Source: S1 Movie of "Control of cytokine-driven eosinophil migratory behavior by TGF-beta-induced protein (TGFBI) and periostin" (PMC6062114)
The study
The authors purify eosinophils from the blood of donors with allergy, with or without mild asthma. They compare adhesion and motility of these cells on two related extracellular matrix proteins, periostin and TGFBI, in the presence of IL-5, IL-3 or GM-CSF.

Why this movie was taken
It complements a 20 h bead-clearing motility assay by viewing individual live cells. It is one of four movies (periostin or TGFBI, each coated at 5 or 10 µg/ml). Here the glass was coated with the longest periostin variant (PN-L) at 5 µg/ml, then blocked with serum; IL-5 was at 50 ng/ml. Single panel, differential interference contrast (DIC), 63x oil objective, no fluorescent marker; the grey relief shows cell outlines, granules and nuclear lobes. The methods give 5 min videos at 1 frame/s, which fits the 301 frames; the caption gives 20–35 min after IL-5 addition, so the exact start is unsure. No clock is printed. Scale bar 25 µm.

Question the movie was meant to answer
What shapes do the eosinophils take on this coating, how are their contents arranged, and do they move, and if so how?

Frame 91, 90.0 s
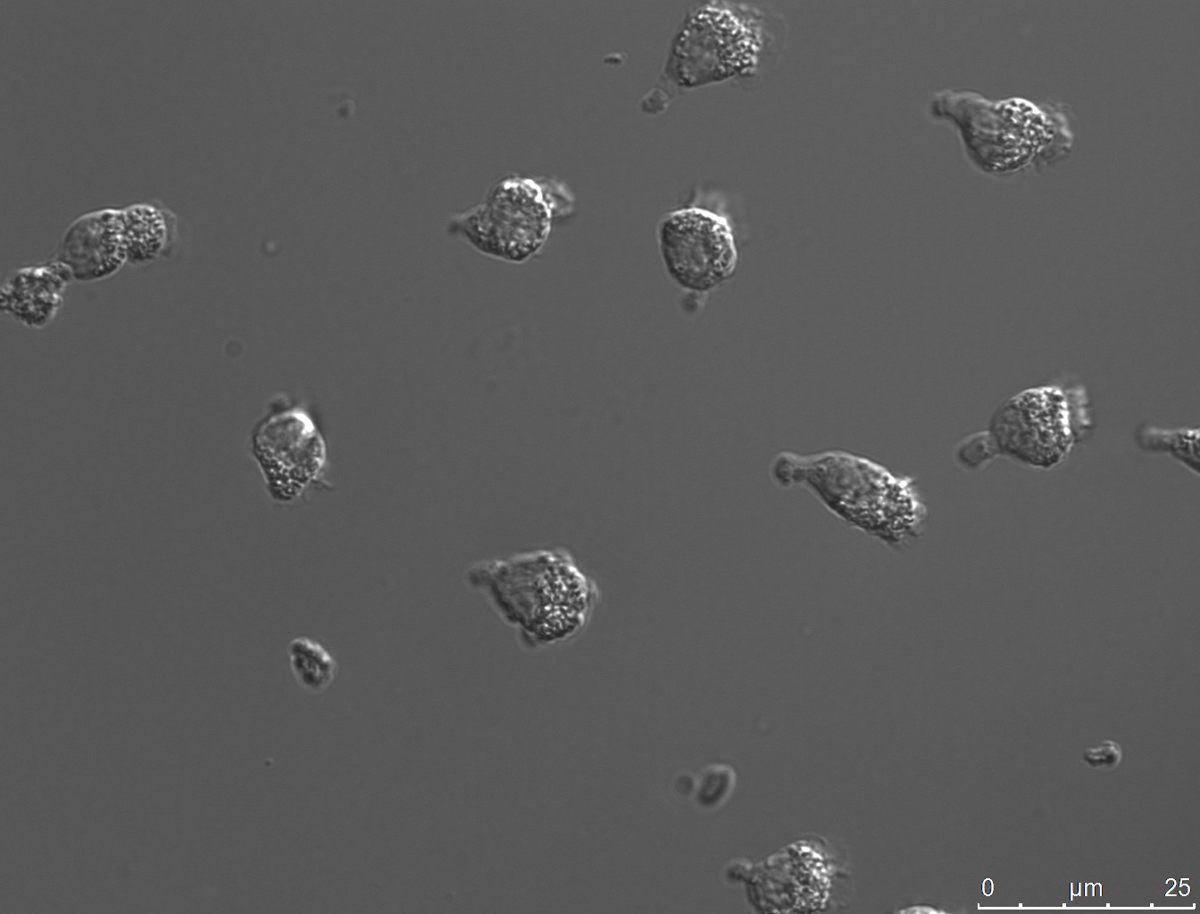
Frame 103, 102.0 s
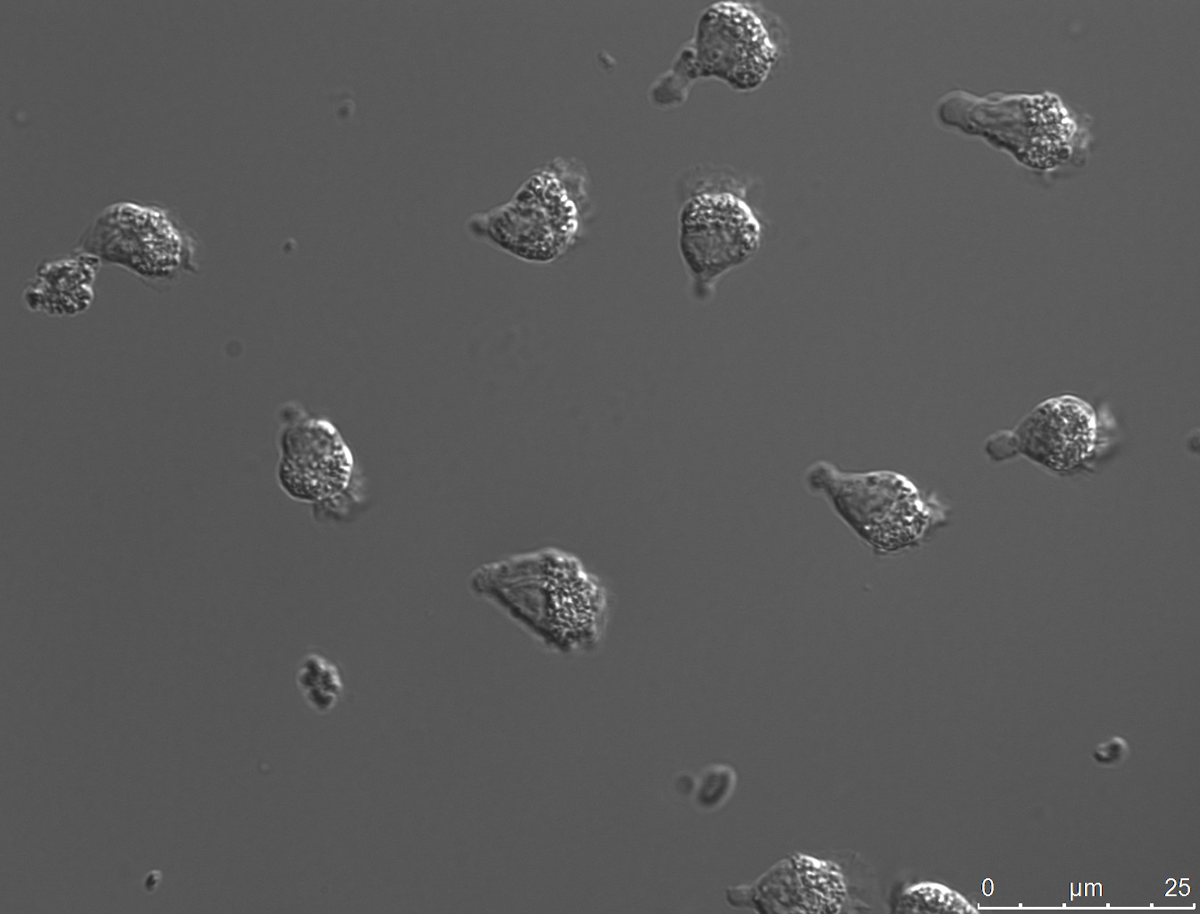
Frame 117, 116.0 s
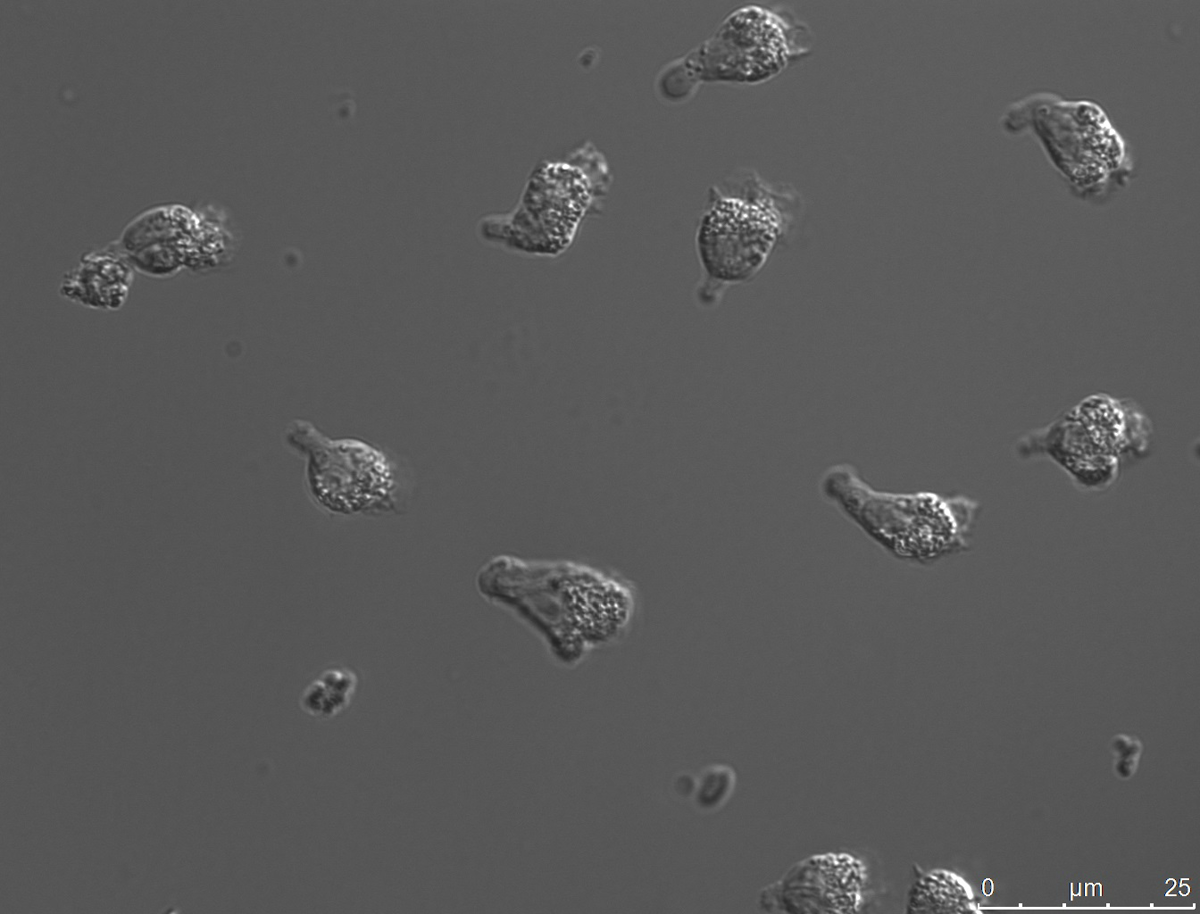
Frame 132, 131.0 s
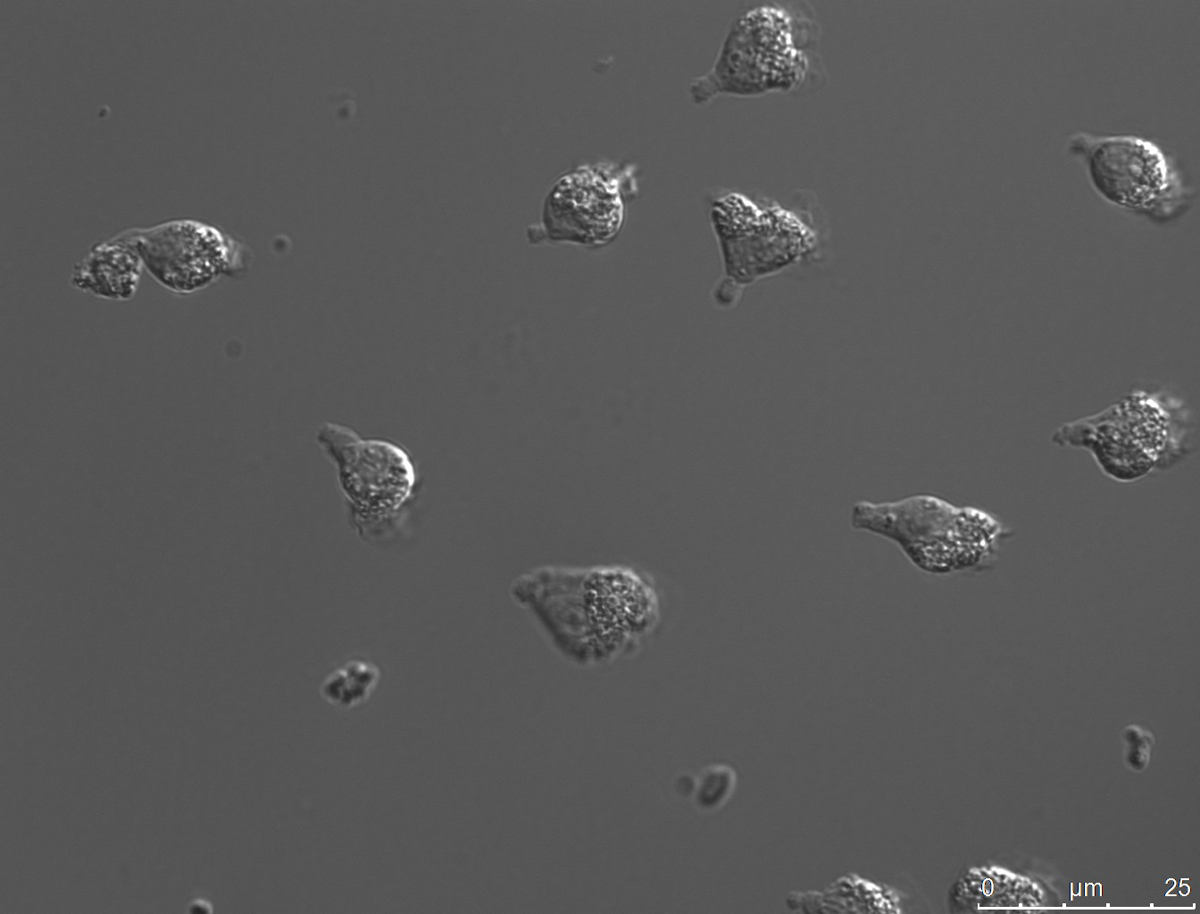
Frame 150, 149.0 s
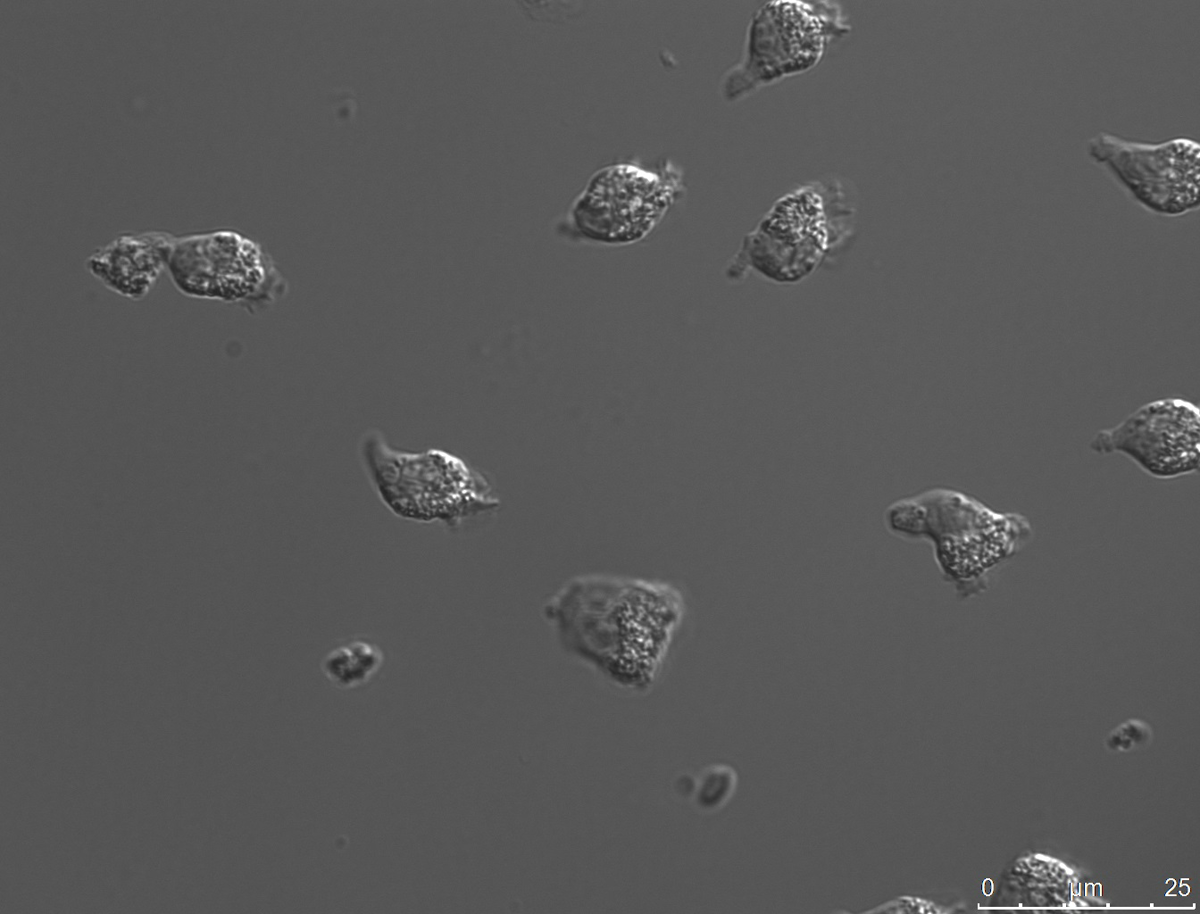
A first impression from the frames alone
One eosinophil changes to a flatter, knobless form with strongly separated contents and still crawls. Seen: early on this cell resembles its neighbours. From about 85 s it broadens and its relief becomes weaker. By 162-171 s it has lost both knobs and most of its frill, and granules fill one lobe opposite a wide smooth rear. It keeps advancing, mixes at about 231 s, becomes a near rectangle at 248-257 s and re-sorts along a new axis. Inference: this may be a second motility mode in which a knob is unnecessary, perhaps with stronger spreading or lower rear contraction. Injury or a different activation state is an alternative. The companion notes describe the sorting, but not the combined loss of knob, frill and height as a mode switch.

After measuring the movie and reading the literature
One eosinophil flattens, yet keeps crawling
One of eleven well-tracked human eosinophils spreads from a compact, tailed shape into a flatter, broader one and keeps crawling, which fits the compact-to-flat conversion that the authors already describe between two modes of migration.

The cause of this shape change, the cell's true height and its rear contraction cannot be tested from these movies, and two parts of the first reader's account failed when measured: separation of contents is no stronger than in neighbours, and the frill is not lost.

Human eosinophils activated with IL-5 crawl on periostin mostly as compact, tailed cells, with ruffles in front, granules behind them and the nucleus and a small knob at the rear. One of eleven well-tracked cells leaves this form and stays broad and low in relief for a long stretch; one other meets the criterion briefly and nine never do. Its outline grows from 100-127 to 175 µm2 by 136-185 s and its relief falls by about 40%. Fine texture then lies below the range of the other cells. A fixed body on the glass and the neighbours show no comparable fall, so a focus shift is not the sole cause, though the focal plane probably sits above the glass and makes flat cells look softer.

The knob shrinks slowly, with a nub to about 159 s. A ring-like body then appears inside the outline at the same place, so the knob may be folded out of sight. Thin veils still lead at 158 and 176-184 s. The granules spread along one side near 240-250 s and regather in front. The cell keeps crawling. It is the slowest of six only at 181-241 s and otherwise ranks in the middle. Relief is partly regained by the end.

Flat cells occur in all three other movies. One cell in S4 and one in S3 convert in a similar way; the cell followed in S2 keeps its knob and does not count.

The paper already gives this reading. It defines acorn and pancake forms, reports areas of 108 and 199 µm2, says that some flat cells migrate persistently but more slowly, that a few alternate between forms, cites all four movies, and concludes that there are two modes. Figs 1 and 2 show other assays. Injury is unlikely because the cell steers, keeps its granules and partly recovers, but no dye was used. Elsewhere, eosinophils flatten under flow and Dictyostelium switches modes spontaneously.

What is left is small: this one cell stays sorted while flat, where the paper's pancakes have dispersed contents. It is probably an intermediate. The second-mode reading is sound but is the authors' own; that no knob is needed, or that contraction falls, is untested.

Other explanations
1. Focus: the plane seems to lie above the glass, so flat cells look blurred and this probably adds to the low texture; area growth, steady neighbours and the fixed body argue against it as sole cause. 4%.
2. Injury or cytolysis: continued crawling, turning, retained granules and partial recovery argue against it; no viability dye. 4%.
3. A third form, flat but sorted, distinct from acorn and pancake: 1 cell here; S2 and S4 also show flat cells with granules to one side, which suits a continuum equally well. 7%.
4. Knob folded out of sight (compatible with the main explanation): about 35%; would remove the claim that no knob is needed.
5. Lower rear contraction as cause: untested.

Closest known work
PMC6062114 (source, opened) is nearest: same movie and the same acorn-pancake conversion. Left over: a time course for one cell, shrinking of the visible knob, and contents that stay sorted while flat. PMC7829934 (opened): human eosinophils flatten and lose circularity within 2-3 min of shear on fibronectin; triggered from rounded cells, not an alternation while crawling. PMC9563996 (opened): spontaneous reversible amoeboid to fan-shaped switching in NF1-deficient Dictyostelium; same kind of switch, different organism. PMC4611147 (abstract only): flow-induced eosinophil flattening through integrins.

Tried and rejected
First segmentation gave no output, replaced. A plotting script failed, corrected. Automatic knob size was unreliable and dropped. S3 area measurement was rejected because touching cells merged. The S2 cell that I first counted as a conversion keeps its knob and is withdrawn. My earlier statement that the target is slower than most was narrowed after matched-window ranks. Cells leaving the frame were excluded as comparisons.

